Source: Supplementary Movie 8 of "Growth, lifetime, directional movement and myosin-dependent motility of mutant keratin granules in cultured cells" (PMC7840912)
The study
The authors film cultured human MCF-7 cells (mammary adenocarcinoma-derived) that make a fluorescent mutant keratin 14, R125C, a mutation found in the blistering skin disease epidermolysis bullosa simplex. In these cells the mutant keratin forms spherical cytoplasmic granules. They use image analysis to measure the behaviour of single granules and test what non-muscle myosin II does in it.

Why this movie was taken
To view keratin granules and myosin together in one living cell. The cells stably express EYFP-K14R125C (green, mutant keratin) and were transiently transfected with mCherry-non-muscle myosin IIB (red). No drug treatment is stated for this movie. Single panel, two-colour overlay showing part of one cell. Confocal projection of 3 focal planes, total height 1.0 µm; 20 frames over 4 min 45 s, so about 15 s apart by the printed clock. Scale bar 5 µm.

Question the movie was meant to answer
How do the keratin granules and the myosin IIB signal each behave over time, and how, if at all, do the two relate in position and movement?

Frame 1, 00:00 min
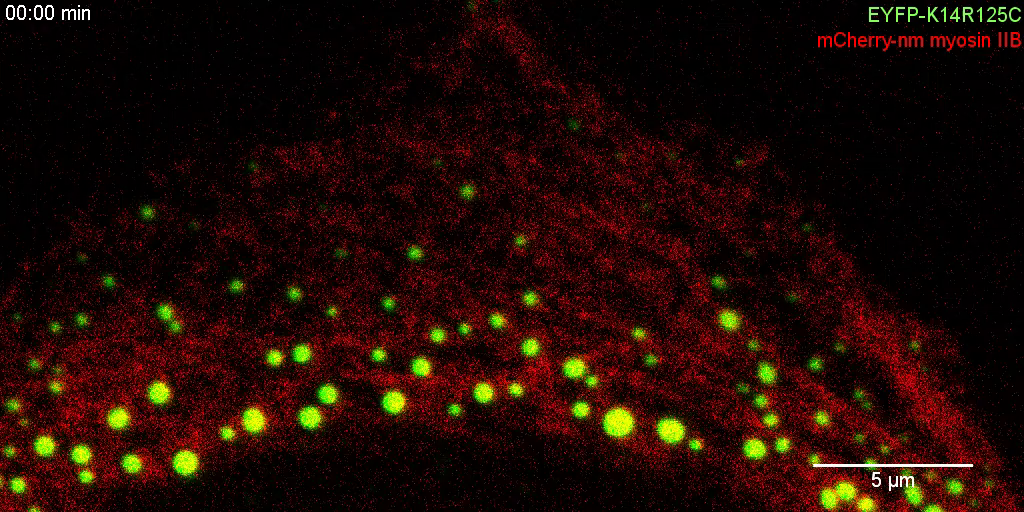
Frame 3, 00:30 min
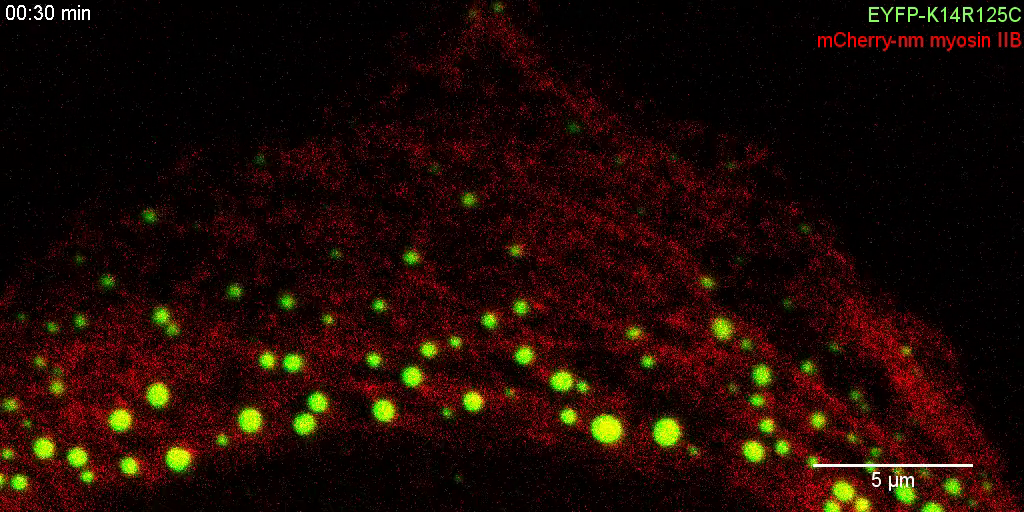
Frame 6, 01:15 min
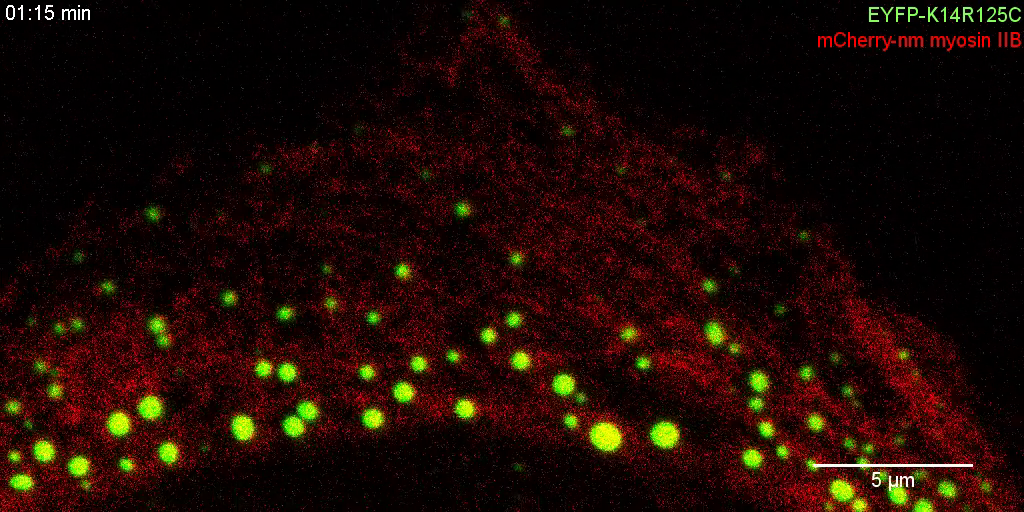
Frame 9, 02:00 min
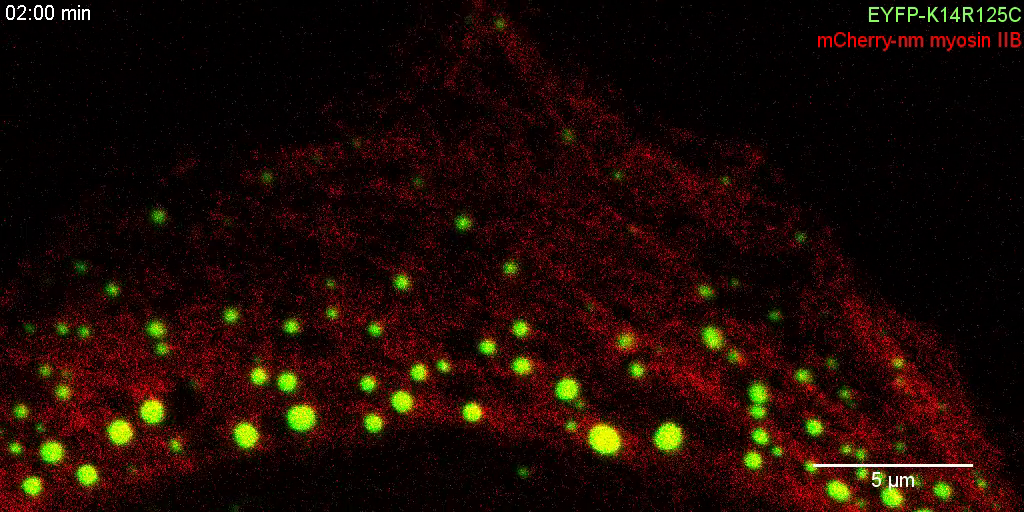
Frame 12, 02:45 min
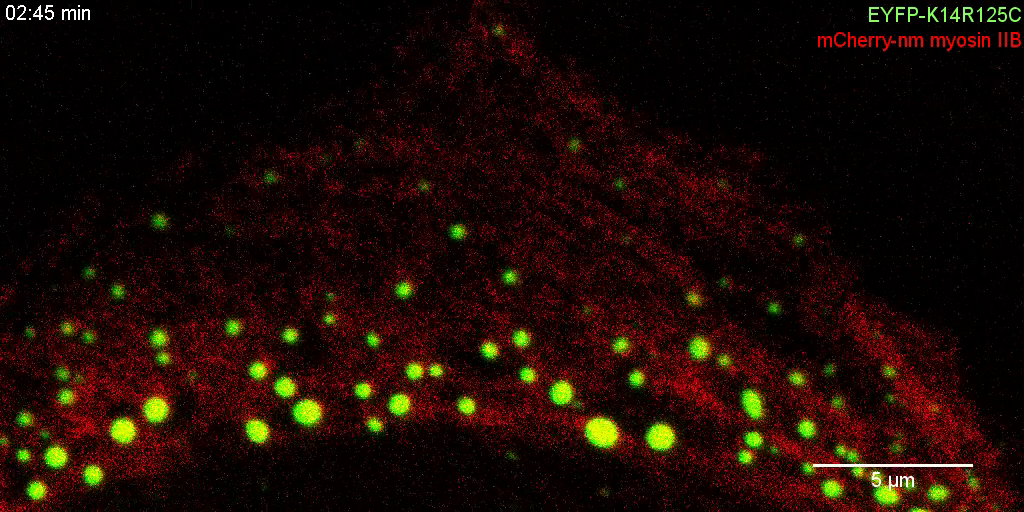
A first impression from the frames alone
Small granules vanish beside large survivors, as in Ostwald ripening. Frames: several small granules lying close to large ones fade out without visibly merging: one beside the second-largest by about 00:45, one beside the largest by about 02:15, and one on the flank of the next large granule by about 03:00. A medium granule nearby is gone by about 04:15. The next large granule looks somewhat wider at the end, while the two largest keep roughly their size. Inference: keratin leaving small granules may be taken up by large ones through the soluble pool, a size-driven coarsening route separate from contact fusion. Caution: a small companion of a lamellar granule survives throughout, and a rather large granule elsewhere in the inner zone dissolves, so size cannot be the only rule.

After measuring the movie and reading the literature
Keratin granules fade mainly where they are, regardless of neighbours
Small mutant-keratin granules beside large ones do fade away, but so do large and isolated granules in the same inner zone, and nearness to a larger granule does not predict which ones go, so this is best read as the inner-zone dissolution the paper already reports rather than large granules feeding on small ones.

Not tested: where the keratin from a vanishing granule goes. That needs photoconversion and unsaturated, full-depth stacks. What can be tested is where granules vanish and whether a large neighbour matters.

Mutant keratin granules form near the cell edge, travel inward while growing, and then dissolve. The first reader saw small granules fade beside large ones and suggested Ostwald ripening. The fade-outs are real: 4 of 4 named granules lose most or all of their signal over several frames, while total green falls about 7%. Two of the four touch their neighbour, so contact uptake is open for those.

Of eleven vanishing granules in Movie 8, six had no clearly larger granule within 1.6 µm, including the third brightest of the field; five did, among them the three smallest. Distance from the dark cell centre predicts shrinkage, and gap to a larger granule does not. Close to that centre, only 20 tracks are available and nothing separates. Location is not sufficient either: twelve granules, mostly large, still sit within 1.5 µm of it at the end.

Movie 1, a deeper stack of another cell, is the strong test. With depth measured from the outer rim, the chance of dissolving within 4 min climbs from 0 near the rim to 0.65 at 7-8 µm (519 dissolving tracks). In the band where loss occurs, depth dominates, gap has no effect, and smaller granules go somewhat sooner. Having less to lose would explain that, but weak ripening through a well-mixed pool cannot be ruled out. Small granules beside larger ones grow normally farther out.

Movie 9 shows the same inner loss before drug. Movie 10 leans the same way, too weakly to stand alone. Each movie is one cell.

Granules touching a fast shrinker gain slightly in Movie 1, whichever is larger. That is not size-directed, and overlapping masks would produce it.

The best reading, about 85%, is position-linked disassembly with small granules finishing first; the last step is inference. The source paper already reports and plots it: shrinkage in the inner part, disappearance in the inner third (Figs 3C, 4C-E), with single tracks followed to dissolution near larger granules (Fig. 2). It also proposes that subunits are re-used. A K14 R125P model has particles disassembling on the way in. What remains new is only the negative neighbour test.

Limits: clipped 8-bit display movies, a 1 µm section in Movie 8, many merged or lost tracks, and cells chosen by the authors.

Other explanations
1. Ostwald ripening as the main cause: about 4%. For: small companions vanish, one neighbour widens, modest extra loss of small granules at matched depth in Movie 1. Against: no effect of gap to a larger granule in 3 of 3 cells tested (Movies 8, 1, 10; Movie 10 is underpowered), 6 of 11 vanishers in Movie 8 are away from clearly larger ones, and growth excess near a shrinker is not size-directed. A well-mixed soluble pool would give ripening without a gap effect; that version is limited only by the small size effect and the strong depth effect.
2. Contact uptake or unresolved fusion adding to the loss of the 2 touching companions: about 15%. For: they touch; in Movie 1 larger granules touching a fast shrinker grow more (+0.054 vs -0.005/min, p=0.0001), and marginally at 0.15-0.40 µm (p=0.056). Against: smaller granules touching a larger shrinker gain as well (+0.085), and larger ones show nothing beyond 0.4 µm (p=0.83); watershed crosstalk would give the same.
3. Exit from the section: 5-10% for a single granule in Movie 8. Against: no broadening; Movie 1 covers most of the signal.
4. Bleaching or display scaling: under 1%; neighbours grow in the same frames.
Rivals may act together, so figures need not add to 100.

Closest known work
PMC7840912 (opened): the source; same cells and the same positional loss over whole cells. What is left as new is only a negative control: gap to a larger granule adds nothing to depth. PMC7177522 (opened around key words): model and movie of K14 R125P cells; particles disassemble into the soluble phase as they move towards the nucleus; concentrations rather than single granules, no ripening in the passages returned. PMC4379186 (not opened; abstract opening only): models of keratin turnover and transport. Searches pairing keratin with Ostwald ripening or phase separation returned no study of it.

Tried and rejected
Gap to a larger granule as predictor of loss: null in Movies 8 and 1 by slopes and in Movies 1 and 10 by events; the same tests find depth clearly in Movies 8 and 1, not in Movie 10. Pooled growth excess near fast shrinkers confined to touching pairs and present in both size orders. Mass gain of the two largest: not measurable for the saturated largest, no lasting gain in the second. Defocus: no broadening. My earlier statement that size does not matter was too strong and is withdrawn after; my earlier 'fourth brightest' was wrong (third). First regression script failed, rerun as a check. Bootstrap in a check resamples whole tracks; earlier p values treat overlapping windows as independent. 3106 of 10660 Movie 1 samples were censored as merged or lost. A check calls a track dissolved if its last signal is under 35% of the sampled one.

